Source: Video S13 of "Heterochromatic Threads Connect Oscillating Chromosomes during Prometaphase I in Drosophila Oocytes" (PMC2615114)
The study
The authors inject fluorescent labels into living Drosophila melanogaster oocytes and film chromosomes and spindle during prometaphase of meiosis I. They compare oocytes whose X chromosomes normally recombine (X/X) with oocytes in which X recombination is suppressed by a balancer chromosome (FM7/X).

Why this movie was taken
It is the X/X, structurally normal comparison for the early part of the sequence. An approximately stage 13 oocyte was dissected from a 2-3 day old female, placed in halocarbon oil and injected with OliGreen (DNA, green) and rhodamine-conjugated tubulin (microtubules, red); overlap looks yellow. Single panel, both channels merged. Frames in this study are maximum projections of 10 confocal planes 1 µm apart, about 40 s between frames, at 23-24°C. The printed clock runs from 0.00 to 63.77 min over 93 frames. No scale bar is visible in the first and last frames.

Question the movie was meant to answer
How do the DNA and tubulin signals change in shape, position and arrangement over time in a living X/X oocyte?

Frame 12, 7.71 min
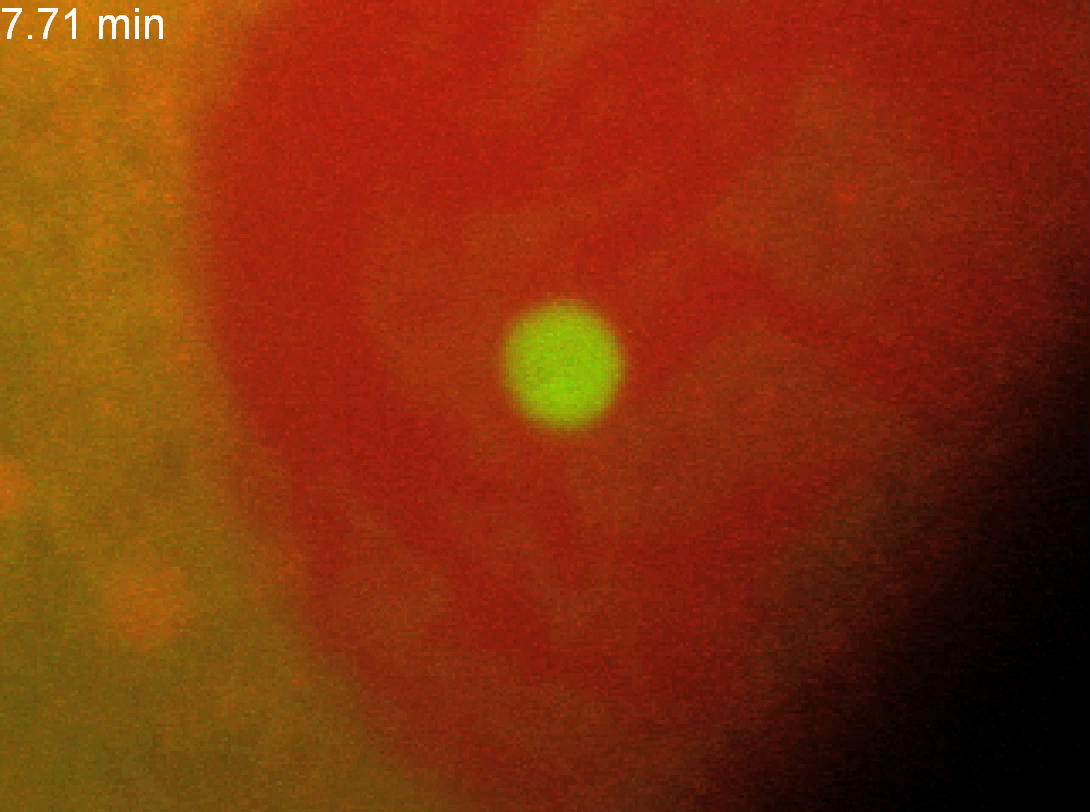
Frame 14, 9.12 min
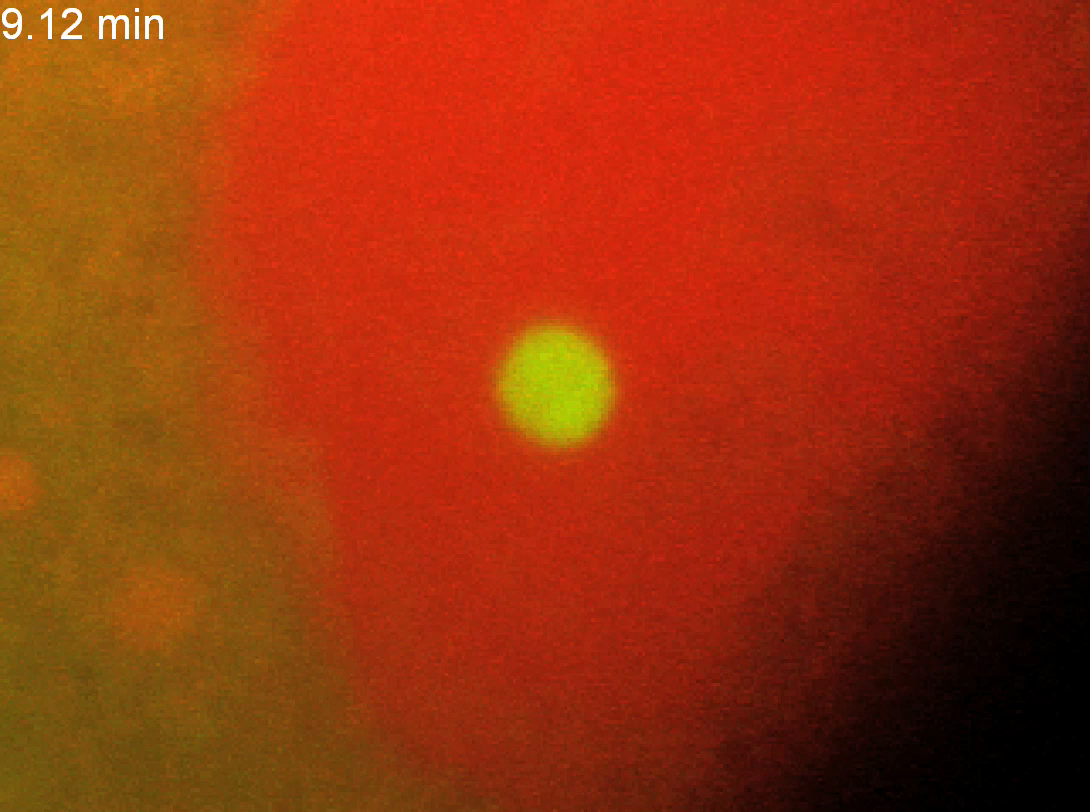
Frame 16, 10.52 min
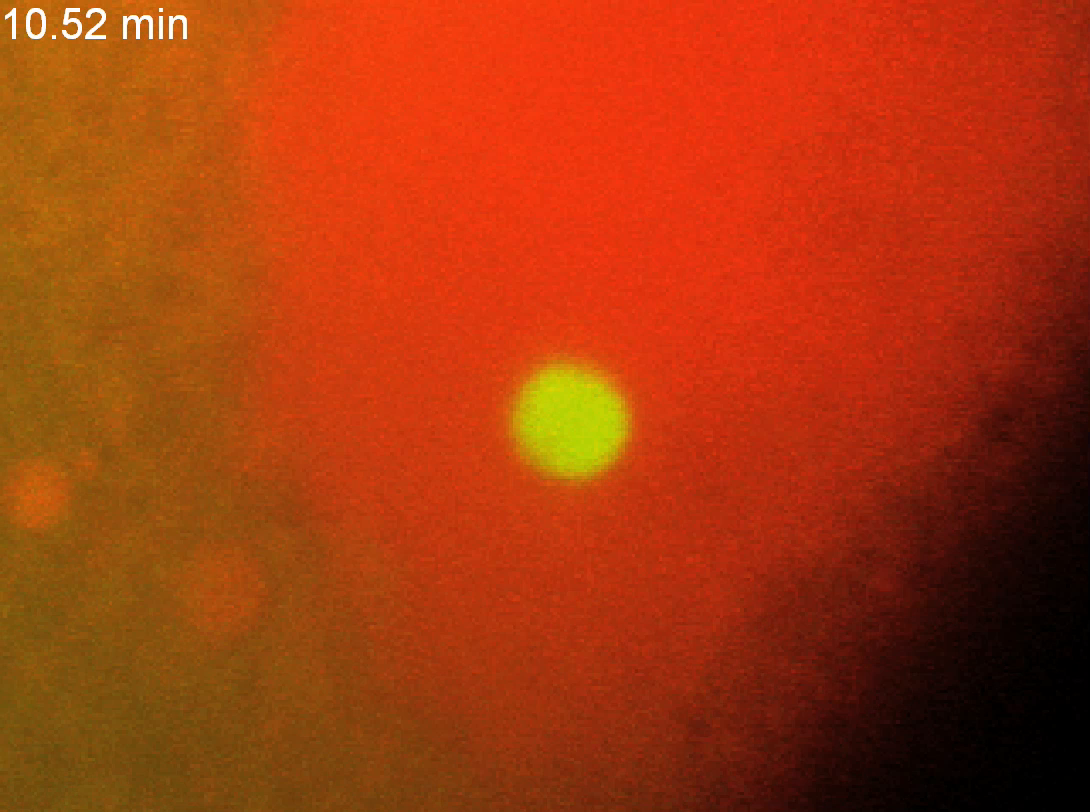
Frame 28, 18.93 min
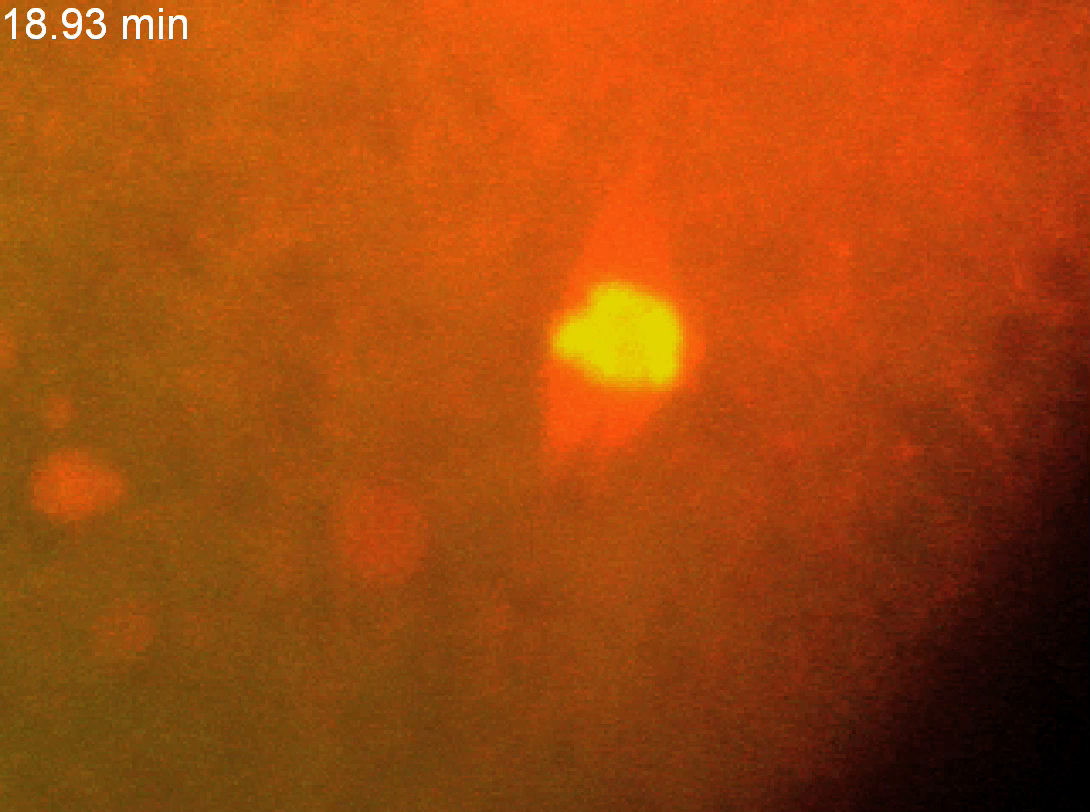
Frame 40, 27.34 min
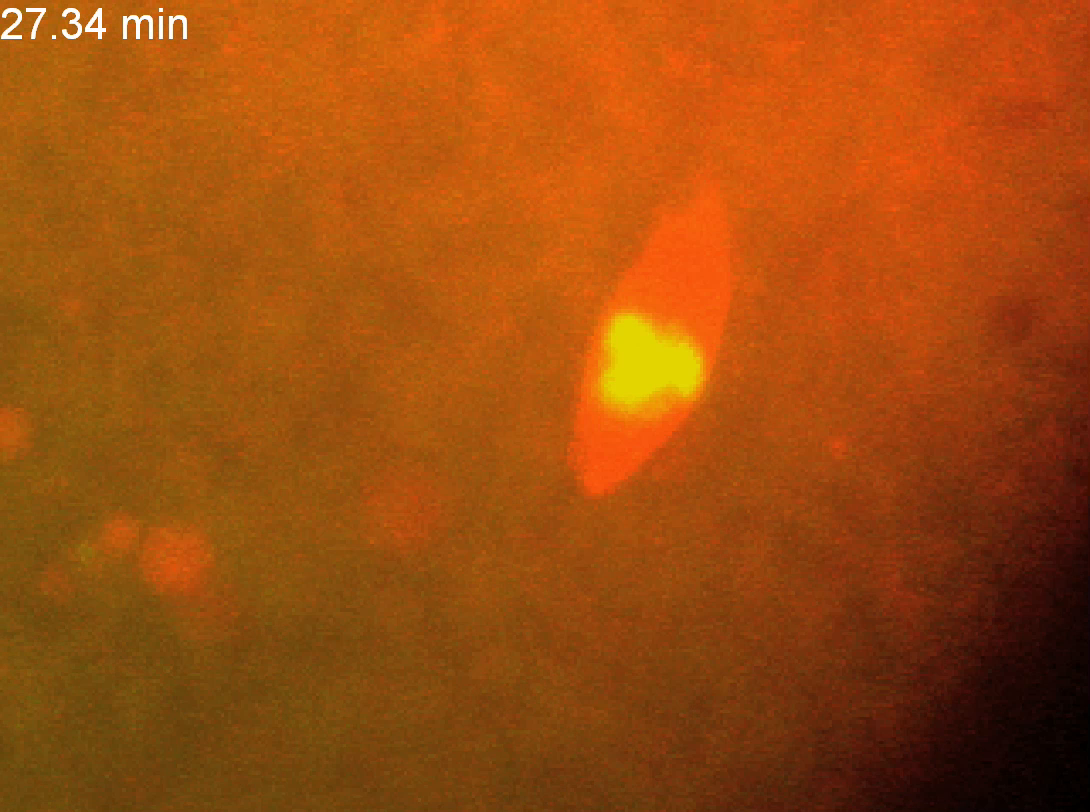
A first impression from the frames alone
First microtubule tuft forms on the side of the karyosome with less background tubulin. Frames: at 14.7 min the only distinct tuft projects from the karyosome on the side where surrounding tubulin is lower, away from the still tubulin-rich former nuclear space. The array that later extends into the tubulin-rich side is fainter at first (16-19 min). If assembly followed free tubulin, the reverse would be expected. Established: chromatin drives most microtubule assembly in fly oocytes. Inference: an incoming cytoplasmic factor, or an asymmetric chromosome domain such as clustered centromeric heterochromatin, may set where assembly begins. The brighter background may also hide a weak array on the other side, so this is one suggestive case.

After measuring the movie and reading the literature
First spindle tuft is one-sided, for one frame
In this fly egg the first spindle fibres appear as one patch on one side of the chromosomes for a single 42-second frame, but the tubulin slope they seem to oppose looks like a fixed feature of the image, and one of the two other eggs that could be checked starts elsewhere.

After the nuclear envelope of a fly oocyte breaks down, microtubules grow around the compact chromosome mass, the karyosome. The first reader saw the first tuft on the side with less tubulin and suggested that something other than free tubulin chooses the starting site. What would settle cause, namely separate z-planes, scan times and markers for centromeres and free tubulin, is absent from these movies.

The tuft is real. In frame 22 one patch lies on the lower karyosome (274 deg, 3170 px), with no comparable patch above and none in frames 20-21. Pasting the same tuft onto the brighter upper side, with the display ceiling applied, recovers it at full and half strength. A weaker rim could still be there, since the upper ring rises by 14 levels. The tuft does point against the slope, whichever fit is used.

The rest does not hold. The one-sidedness lasts one frame: 0.7 min later both sides have arrays. Whether the upper one is fainter cannot be judged, because red tops out near 247 and 73% of the upper rim is at that ceiling by frame 24. The slope is not a fading nuclear remnant either. After steepening in frames 14-18 it keeps much the same direction and steepness to frame 90. Depth, oocyte shape or dye distribution is likelier (inference).

Two of five other movies opened contain assembly. In S2 a bundle at 147 deg lies 15-80 deg from the slope, depending on how the oocyte edge is masked, so it is not on the low side; the first faint rise, a frame earlier, is at 92 deg. In S1 the start is a diffuse rim, stronger at 111-118 deg, about 90-160 deg from a weak, fit-dependent slope; that leans towards the reader's idea. In all, 1 of 3 oocytes clearly opposes the slope, 1 leans so and 1 does not. Three cases cannot prove randomness. Facing the nearest oocyte edge fails in S2.

What is shared is an uneven first appearance (3 of 3; a sharp bundle in 2 of 3), then spread round the karyosome in about 0.7-2.1 min. This fits published chromosome-driven assembly, in which asters join the karyosome and microtubules then grow out in all directions. Rapid amplification or a heterochromatin domain recruiting the passenger complex could contribute, but neither is marked. Scan order is a serious rival, since each frame is a sequential ten-plane stack.

The passages read and Figures S1 and 9 do not treat the side of first growth; Text S1 was unavailable. Verdict: a genuine, brief, one-sided start of a known kind; the counter-gradient reading is not supported.

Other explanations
1) Scan timing: each frame is a sequential 10-plane stack then a 20 s gap. If assembly ignites during the stack, only late planes show it. For: 42% (main) and 89% (S2 frame 13) of the first patch overlies the karyosome, so it may lie above or below it; in the main movie all is changed one frame later. Against: S2 stays uneven for two or three frames. Untested without the planes. About 35%, compatible with the best explanation.
2) Upper array hidden by bright background: at equal or half strength rejected by paste-in; a weaker rim is allowed, and the upper ring does rise by 14. In frames 23-29 the ceiling does distort. About 10%.
3) A small aster docks and seeds growth, as PMC3022845 describes for earlier Ncd-GFP work. For: compact patch; faint streaks beside the karyosome in frames 19-21 by eye. Against: none passes threshold. About 15%.
4) A fixed chromosome domain (heterochromatin/HP1/passenger complex). No marker; untested. About 15%.
5) Flow or trailing-side effect: karyosome moved up and right in frames 19-22, tuft below. One case, stage drift not separated. About 5%.
6) Cortex-facing side: nearest dark edge at 321 deg (main, tuft 274), about 125-130 (S1, patch 111-118), 26 (S2, patch 147). Fits S1, roughly main, fails in S2.

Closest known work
Nearest: PMC3022845 (opened, passages): summarises rhodamine-tubulin and Ncd-GFP live imaging; microtubules grow from the karyosome, small asters join it, then growth in all directions. Same: karyosome-driven growth, local foci, then all round. Left as new: only the direction of the first patch in 3 oocytes, which shows no rule.
PMC13174702 (opened, passages): microtubules accumulate round the chromosomes after breakdown; HP1 recruits the passenger complex to start assembly. No one-sided first tuft in the passages read.
PMC4608789 (opened, passages): initiation is independent of kinetochores; centromeres clustered before breakdown.
PMC11222656 (opened, passages): soluble tubulin concentrates in the nuclear volume at breakdown in C. elegans, with Drosophila mitotic precedents.
PMC6168254 (opened, passages): Subito recruits gamma-tubulin and could amplify microtubules exponentially.
PMC3154956 (opened, passages): same labels; no side of first growth in the passages read.
Sköld et al. 2005 not opened; the earlier Ncd-GFP work is known here only through PMC3022845.

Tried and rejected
Sector profiles without a background fit gave false negative excess above because of the slope; replaced by fits and frame changes. Hidden upper tuft: pasted in eight directions, rejected at full and half strength. Nuclear-remnant slope followed to frame 90: static. Slope direction refitted with edge masking: stable in main, unstable in S1 and S2, so my first claim that the S2 tuft lies close to the brightest direction was narrowed to 'not on the low side', and 'focal in 3 of 3' was narrowed to a sharp bundle in 2 of 3. Cortex-facing rule fails in S2. S4, S7, S10: no assembly to test. Text S1 unavailable.

